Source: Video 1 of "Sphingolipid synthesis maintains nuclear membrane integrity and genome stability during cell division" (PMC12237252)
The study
The authors lower sphingolipid synthesis in yeast and human cells, by gene deletion, knockdown or drugs such as myriocin (an inhibitor of serine palmitoyltransferase), and examine the nucleus and cell division.

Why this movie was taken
According to its caption and file number it is the no-drug control for a companion movie of cells given 5 µM myriocin. Nothing printed in the frames confirms the treatment, so that rests on the caption and file order. It shows live RPE-1 cells (untransformed human retinal pigment epithelial cells, hTERT) in medium with 10% lipid-depleted serum. The cells express histone H2B tagged with GFP (green), which marks chromatin; the nuclear membrane and the rest of the cell are not labelled. Single panel, fluorescence only. Images were taken every 20 min and are played at 1 per second; about 25 distinct images, so roughly 8 h. No clock or scale bar is visible in the frames supplied.

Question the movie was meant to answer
What do the chromatin and the shape of the nuclei look like over time, including around cell division, in cells without drug?

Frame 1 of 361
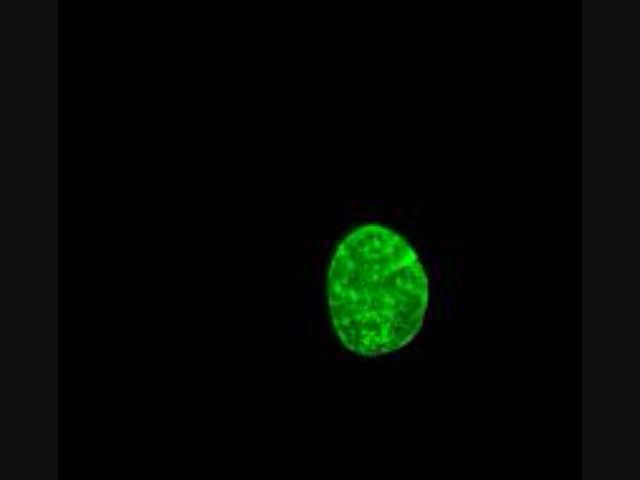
The cell is in interphase: its H2B-GFP-labelled chromatin fills one smooth oval nucleus, finely mottled where DNA is packed more or less densely, with no separate condensed chromosomes. H2B is a core histone, so the signal reports where DNA lies and how compact it is; the unlabelled envelope can only be inferred from the chromatin's edge. That edge is sharp and evenly convex, as expected if the lamina and the heterochromatin tethered to it support a taut envelope. The exception is a dense streak running inward from a slight notch in one flank, probably a fold or groove in the envelope with chromatin lining it, a feature often seen in healthy, flattened RPE-1 nuclei.

In human cells generally, chromosomes condense and the envelope disperses into the ER at mitosis, then membrane re-encloses the chromatin of each daughter, and the nuclei expand by import and by adding membrane. That rebuilding demands lipid, and the lipid-depleted serum makes cells rely more on their own synthesis. Myriocin would block the first step of sphingolipid synthesis; here, according to the caption, that step is left intact, so this cell sets the baseline for nuclear shape through division. A single frame cannot tell whether it is in G1, S or G2.

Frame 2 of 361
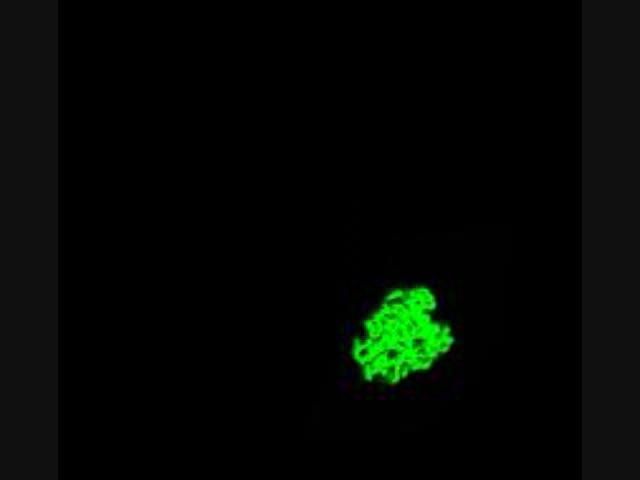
The cell has entered mitosis and is probably in prometaphase: within one imaging step, nominally 20 min, its diffuse chromatin has compacted into bright, tangled threads with dark gaps between them. The H2B-GFP now occupies little more than half its former area, so it brightens mainly because the same histones are packed more densely, perhaps helped by the cell rounding up. In human cells, CDK1-cyclin B drives this step by activating condensins and by disassembling the lamina and pores.

The smooth oval edge has given way to a ragged, notched outline with chromosome arms sticking out, which suggests that the envelope no longer confines the chromatin, though breakdown is inferred, since no membrane is labelled. The chromosomes form no plate yet, so spindle capture and alignment are probably still under way.

The first image can now be placed in late G2 or the very start of prophase; its fold may have been a centrosome-associated groove of that stage, but this remains a guess.

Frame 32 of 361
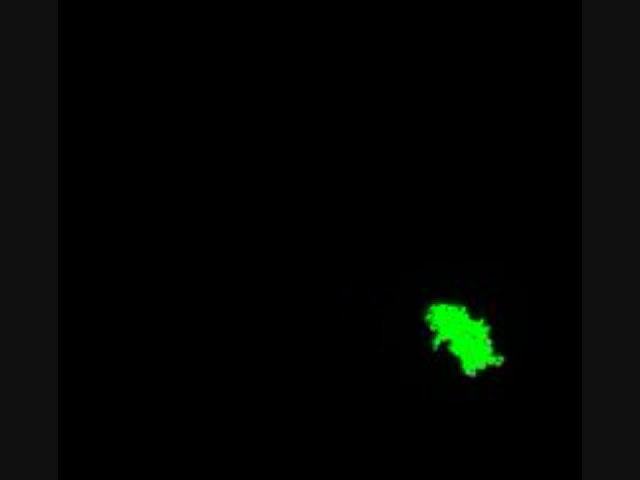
The spindle has gathered the scattered chromosomes into a thick, nearly formed metaphase plate, so the cell is now in late prometaphase or early metaphase. The threads and gaps have merged into a compact, elongated bar of H2B-GFP covering roughly half the earlier area, within a single imaging step (nominally 20 min). In human cells generally, kinetochores bind microtubules from both poles, and motors such as CENP-E and the chromokinesins help move chromosomes to the equator. The unlabelled spindle should therefore lie across the bar's short axis.

Arms protrude from one flank and one end. They may belong to chromosomes still aligning, or simply be arms hanging off a well-aligned plate. No chromosome lies clearly apart, and no gap marks sister separation, so anaphase has not visibly begun. The spindle checkpoint probably still restrains APC/C, or has only just been satisfied.

The whole chromosome mass has also shifted sideways, perhaps through spindle or cell movement.

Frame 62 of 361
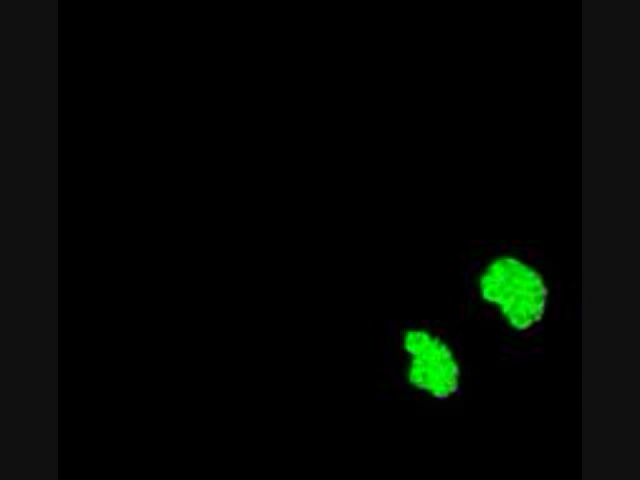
The cell has separated its sister chromatids into two daughters that are now in late telophase or very early G1. Two H2B-GFP masses have replaced the plate within a single imaging step (nominally 20 min), so anaphase fell unseen inside that step. They lie on either side of the old plate position, along its short axis, which supports the spindle axis inferred earlier. The checkpoint must have been satisfied, letting APC/C trigger separase to cut cohesin. No bridge, lagging chromosome or micronucleus is visible. Mitosis is running at an ordinary pace: this cell was still in interphase about an hour ago, and untroubled hTERT-RPE1 cells normally finish mitosis in under 60 min [PMC12316910].

Each mass is mottled and has lost its projecting arms, so chromatin is probably decondensing inside a re-forming envelope. In human cells, BAF holds the chromosomes together as ER membrane encloses them, and ESCRT-III seals the gaps. Both daughters are still lobed: one is indented toward its sister, the other has a knob set off by an outer-flank notch. Even in this presumed control, then, newly formed nuclei are irregular; whether they round up with expansion remains to be seen.

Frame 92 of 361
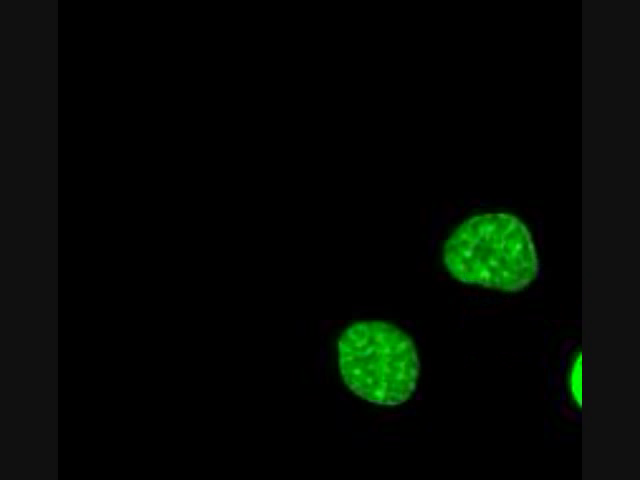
Both daughters have settled into early G1 and rebuilt expanded, mostly smooth nuclei, answering the question left open last time. Within one imaging step (nominally 20 min) each H2B-GFP area has grown to about twice its size while dimming, as expected when the same chromatin decondenses and spreads. Flattening of the respreading cells probably adds to this. In human cells, new pores import lamins and other proteins, and ER-derived membrane supplies the extra surface; here, that growth has evidently kept pace well enough to erase the knob and deep indentation. One daughter is now a convex oval; the other keeps only a shallow concavity facing its sister. The two nuclei carry summed H2B-GFP signals within about 5% of each other, which fits an equal share of chromatin.

Fine bright foci probably mark denser heterochromatin, and a darker central patch in one nucleus may be a re-forming nucleolus. The sisters have also moved farther apart, suggesting spreading and migration. A third, much brighter nucleus partly enters the field; it could express more H2B-GFP or hold denser chromatin.

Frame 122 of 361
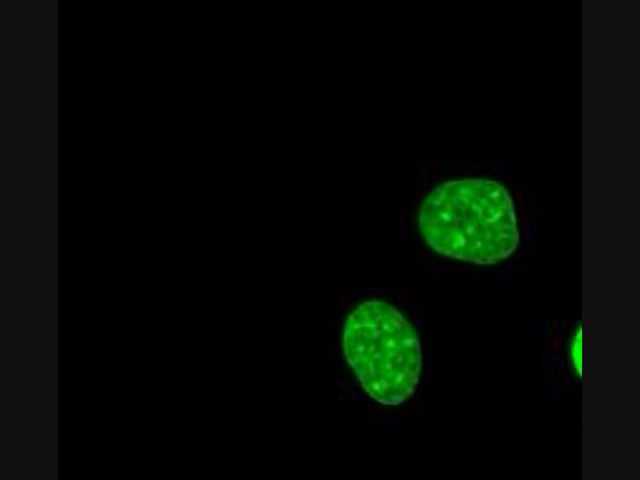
The daughters are now in steadier G1 growth, with expansion slowing and shape becoming the main change. Over one imaging step (nominally 20 min) the H2B-GFP area has grown by about a sixth to a fifth in one nucleus and about an eighth in the other, against a near doubling in the step before, so the fast post-mitotic re-expansion seems mostly complete. The nucleus that kept a concavity toward its sister has filled it out, leaving only a slight flattening on another flank; its indentation was therefore transient, as expected if import and membrane supply keep pace.

Its sister has stretched from a rounded to an elongated oval with a smooth edge. Actin and microtubules pulling through LINC complexes as the cell polarizes could do this, though the cytoskeleton is unlabelled.

In both, fewer, more distinct bright foci stand out from a smoother, dimmer background, probably heterochromatin clustering as euchromatin opens, although focus could contribute. The sisters are no closer or farther apart, and all three nuclei shifted the same general way, so some of the movement may be stage drift.

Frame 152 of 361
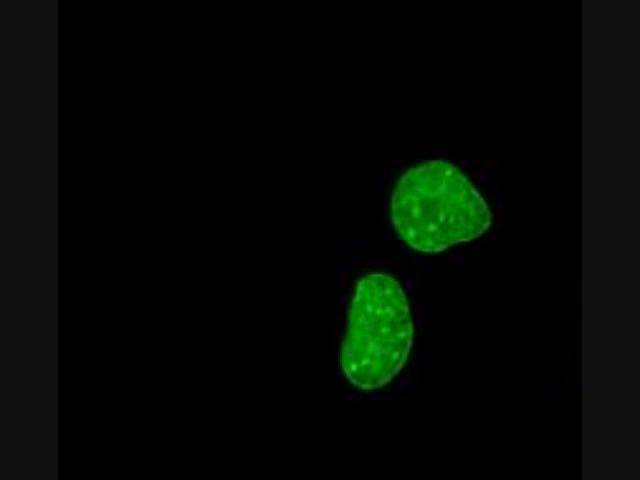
The two G1 nuclei are now being reshaped more than enlarged, probably by forces from their migrating cells. Each H2B-GFP area is nearly unchanged, yet within one imaging step (nominally 20 min) one daughter has become a teardrop with a blunt tip and a shallow hollow beside it, while its sister has lengthened into a bean, concave on one long flank. Edges stay smooth, without blebs or fragments, which suggests gentle bending by perinuclear actin, microtubules or the centrosome; turning of the nucleus or slack envelope could also contribute.

The sisters have moved by different amounts and slightly closer together, while the third nucleus has left the field on the opposite side, so stage drift alone cannot explain this interval.

Several large bright foci have become smaller or fainter, probably through further decondensation or a focus change. The earlier rounding was thus not a fixed endpoint: even presumed control nuclei acquire new concavities in interphase.

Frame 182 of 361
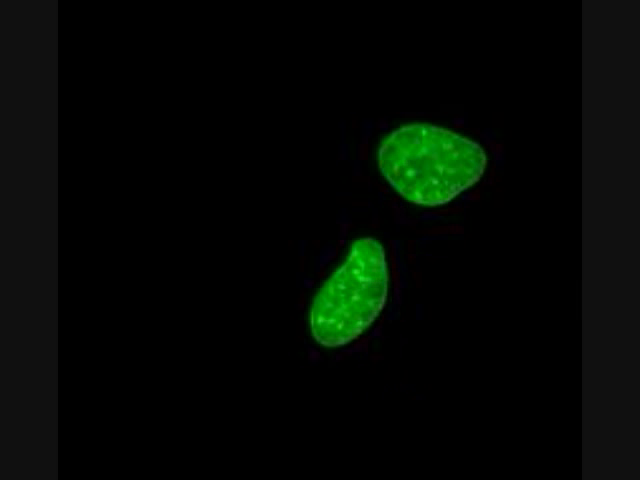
The two G1 nuclei are still being reshaped, and in opposite directions, which fits local forces within each cell better than a shared defect in rebuilding the envelope. Over one imaging step (nominally 20 min), the teardrop nucleus has nearly lost its hollow and become a broad, blunt egg of similar area, so that dent was reversible, as expected of an envelope backed by an elastic lamina. Its sister's concavity has instead sharpened into a shoulder that sets off a narrower end toward the first nucleus, while its long axis has tilted. Actin cables, microtubules or the centrosome could be pressing there, though rotation could also expose an existing dent. Its projected area is about a tenth smaller, which suggests tilting or squeezing rather than lost content, since its summed H2B-GFP has hardly fallen.

Bright foci are prominent again in this sister, with short streaks near the narrowed end, perhaps heterochromatin gathered along a fold. Their return makes focus or nuclear turning a likelier cause of the earlier fading than steady decondensation. Both nuclei shifted largely together, so drift may contribute, but they also separated slightly.

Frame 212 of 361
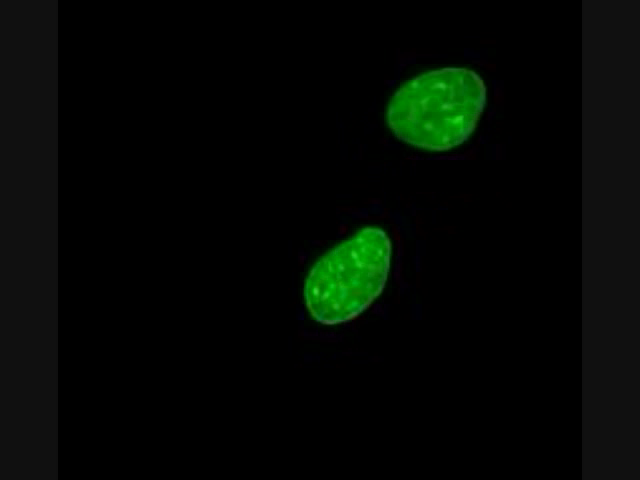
The sister cells are moving apart, and both nuclei are easing back toward simpler ovals, which again suggests reversible bending by the cells around them. The former teardrop nucleus has travelled about three times as far as its sister, widening the gap by roughly a quarter within one imaging step (nominally 20 min). Stage drift could add to their shared direction but not to this difference, so at least one cell is probably migrating.

The shouldered nucleus has become shorter and broader, and its long concavity has shrunk to a small notch beside a blunt end. Its projected area has recovered slightly, supporting the earlier idea of tilting or squeezing rather than lost content. The streaks at that end have given way to more scattered foci, as if a fold had relaxed, though rotation or focus could do the same. Its sister is now a compact oval with a slightly flattened flank, a turned long axis and rearranged streaks, so it has probably rotated. Neither nucleus shows blebs or fragments of chromatin.

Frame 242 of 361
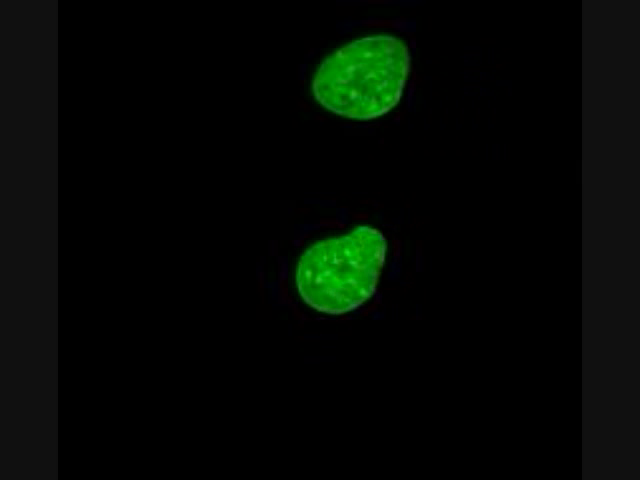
The two sister cells now differ clearly in behaviour: one is migrating, while the other stays nearly in place as its nucleus is bent again. Within one imaging step (nominally 20 min), the egg-shaped nucleus has travelled almost its own length and kept its outline, with the flattened flank on its trailing side. Its sister has barely moved, so simple stage drift cannot explain this. The gap is almost unchanged because the travel was mostly sideways.

In the nearly stationary cell, the nuclear body has rounded, while the notch has deepened and sets off a blunt knob toward the sister. The easing noted last time was therefore not lasting. Deformation here does not follow nuclear travel, favouring local pressure from actin or the centrosome, or a softer patch of lamina. H2B-GFP continues smoothly into the knob, so no chromatin is pinching off.

The migrating nucleus's coarse streaks have become finer foci, probably through turning or focus.

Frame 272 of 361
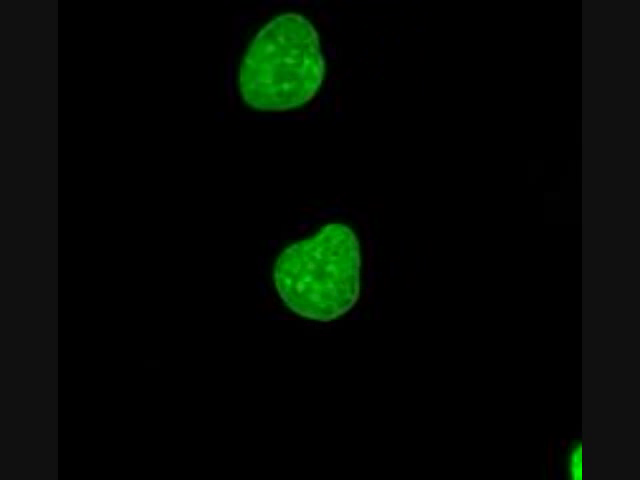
The migrating sister keeps moving in the same direction, so its travel looks like sustained migration, and its nucleus is being turned or reshaped as it goes. In one imaging step (nominally 20 min) the nucleus has moved most of its own length, nearly four times as far as its sister. Drift could supply the small shared component but not that difference. Its long axis now lies more across the path, and its trailing flank has become slightly concave. Traction or pressure through perinuclear actin and LINC complexes could do this, though rotation alone might reposition an existing dent.

In the slower cell, the notch has opened into a broad hollow and the knob has widened into the nuclear body, with continuous H2B-GFP, and the projected area has grown by about a tenth. The nucleus may be enlarging or flattening as the cell spreads; one focal plane cannot separate these. Either way, this supports the earlier view that the knob was a bend in an intact nucleus rather than chromatin pinching off, but the nucleus has not become round.

A brighter nucleus is entering at the edge of the field; whether it is the one seen before cannot be told.

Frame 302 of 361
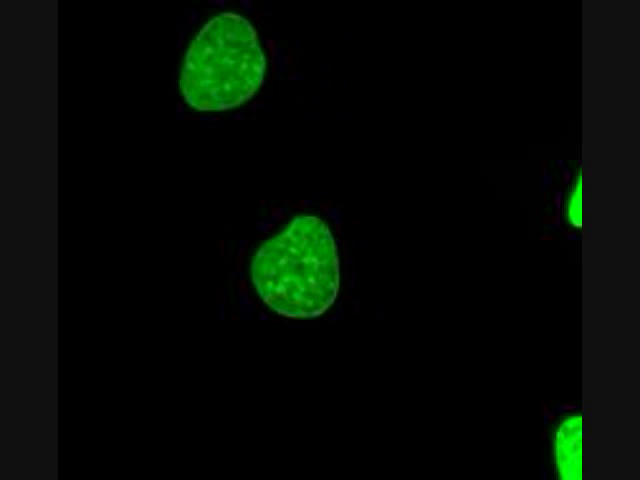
The migrating sister keeps travelling the same way with its nucleus held in a nearly constant shape and orientation, so it appears steadily polarized rather than still turning. Over one imaging step (nominally 20 min) this nucleus has moved a little over half its length, and the shallow dent persists on its trailing flank. Perinuclear actin and microtubules acting through LINC complexes probably hold that posture.

The sister and the brighter nucleus at the field's edge have shifted partly the same way, so drift may supply some of the travel, but the migrating nucleus still moved over twice as far as its sister.

In the slower cell the nucleus is relaxing further: its hollow is shallower, the opposite flank has rounded out, and its projected area is larger again, by about 7%. This again fits easing of local pressure on an elastic lamina, with growth or flattening of the nucleus continuing.

A second very bright nucleus has appeared at the edge. The first, now more exposed, has mottled interphase chromatin, so its brightness more likely reflects higher H2B-GFP expression than mitotic compaction.

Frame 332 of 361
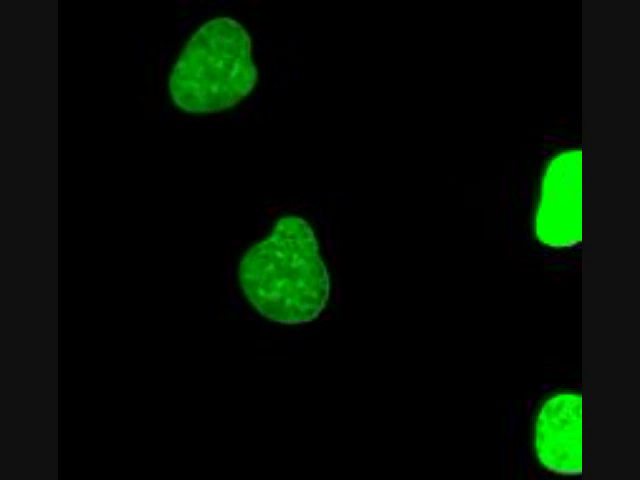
Both sister nuclei are being indented again, so the slower cell's nuclear relaxation was temporary. Within about one imaging step (nominally 20 min), its nucleus has re-formed the knob facing its sister, now with a waist: the old hollow has sharpened into a notch and the opposite flank has become slightly concave. Inward pressure from both sides, perhaps by perinuclear actin, would fit; so would a persistently softer patch of lamina, since the knob recurs at the same end. H2B-GFP runs unbroken through the neck, with fewer bright foci in the knob, so chromatin is squeezed or bulging rather than pinched off.

The other nucleus's shallow dent has deepened into a notch beside a rounded lobe. This nucleus has moved no farther than its sister, in the same direction, so drift could explain its travel and the steady polarization I inferred has at least paused. Deformation thus continues without relative movement of the sisters. The second edge nucleus is saturated, hiding its chromatin texture, but its smooth outline suggests interphase.

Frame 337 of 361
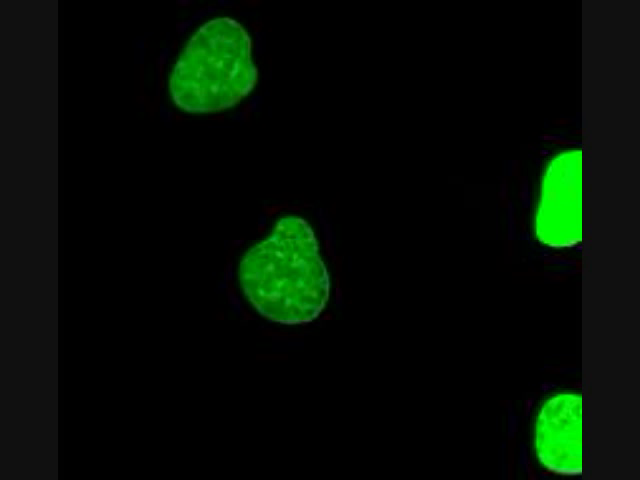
Neither sister nucleus has visibly changed: the knob and its waist, the notch in the other nucleus, the pattern of H2B-GFP foci and the positions of all four nuclei match the previous view. The two views are so close together that they most likely show the same 20-min time point, since each image is held for several movie frames. The stillness therefore cannot show that the cells have stopped moving or that the indentations have become stable. Whether the knob relaxes again, as it did before, remains open.

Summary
One RPE-1 cell divided and its daughters rebuilt intact nuclei, which were then repeatedly deformed in interphase. The movie holds 13 distinct images, so at the stated 20-min interval it spans about 4 h, not the 8 h first assumed. At the start, H2B-GFP chromatin filled a smooth oval nucleus with one fold. By 20 min chromatin had condensed, and by 40 min chromosomes formed a thick plate. Anaphase fell between images; by 1 h two compact, lobed masses were in telophase or very early G1.

By 1 h 20 min each had roughly doubled in area, dimmed and become mostly smooth. Growth then slowed to about 12–20% in the next step, while shape kept changing until the last view at 4 h: dents and a knob appeared, eased and returned. From 3 h to 3 h 40 min the slower cell's nucleus gained about another fifth in projected area, while its sister's changed little. The sister travelled much farther for part of this time.

In human cells, re-formed envelopes expand by nuclear import and ER-derived membrane, while lamina and chromatin resist forces from the cytoskeleton. None of these was labelled, so their roles here are inferred.

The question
In this presumed untreated cell, chromatin condensed, aligned and separated without a visible bridge, lagging chromosome or micronucleus (frames 2, 32, 62). Daughter nuclei were lobed at first, then expanded and mostly smoothed within about 20–40 min (62, 92, 122). They did not stay round: shallow indentations and one knob came and went (152–302) and were present at the end (332, 337), with chromatin continuous throughout.

In the companion myriocin movie one daughter also becomes a smooth oval, but its sister stays multilobed until the end, about 2 h or more after division. With one division in each movie this is only suggestive, and late control nuclei are not perfectly convex either.

The movie answers partly. It follows one division, misses anaphase, lacks an envelope marker, and does not itself confirm the absence of drug. It shows that irregularity occurs in this baseline, but not how often, nor what myriocin changes.

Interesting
1. The slower daughter's knob eased and re-formed at the same end (242–332), its notch growing shallower and then deeper again. A soft lamina patch, a persistent fold, a fixed centrosome or microtubules pressing where actomyosin tension is low could explain this; in mesenchymal stem cells, reduced traction lets microtubules gather around the nucleus and invaginations form [PMC10076026]. Recurrence is fairly certain, the cause is not. Image lamin A/B1, centrosomes and actin in 3D, then relax actomyosin or depolymerize microtubules.

2. Mitosis kept a normal pace in lipid-depleted serum: interphase at 0, prometaphase at 20 min, a plate at 40 min and telophase by 1 h. Untroubled hTERT-RPE1 cells finish within 60 min [PMC12316910], and an RPE-1 cell in the companion no-drug refractive-index movie goes from apparent envelope breakdown to cleavage in roughly 20–30 min. Any lipid shortage therefore did not grossly delay this division. Coarse timing could hide a delay of some minutes. Time many divisions every 1–2 min in normal and lipid-depleted serum.

3. The sisters differed in motility: between about 2 h 20 min and 3 h 40 min (182–302) one nucleus repeatedly outran the other, by about three- to ninefold per step, then paused. Unequal polarity or local contacts could cause this. The difference is clear, but inheritance is speculative. Track many sister pairs with labelled cell edges and centrosomes, correcting for drift with fiducials.

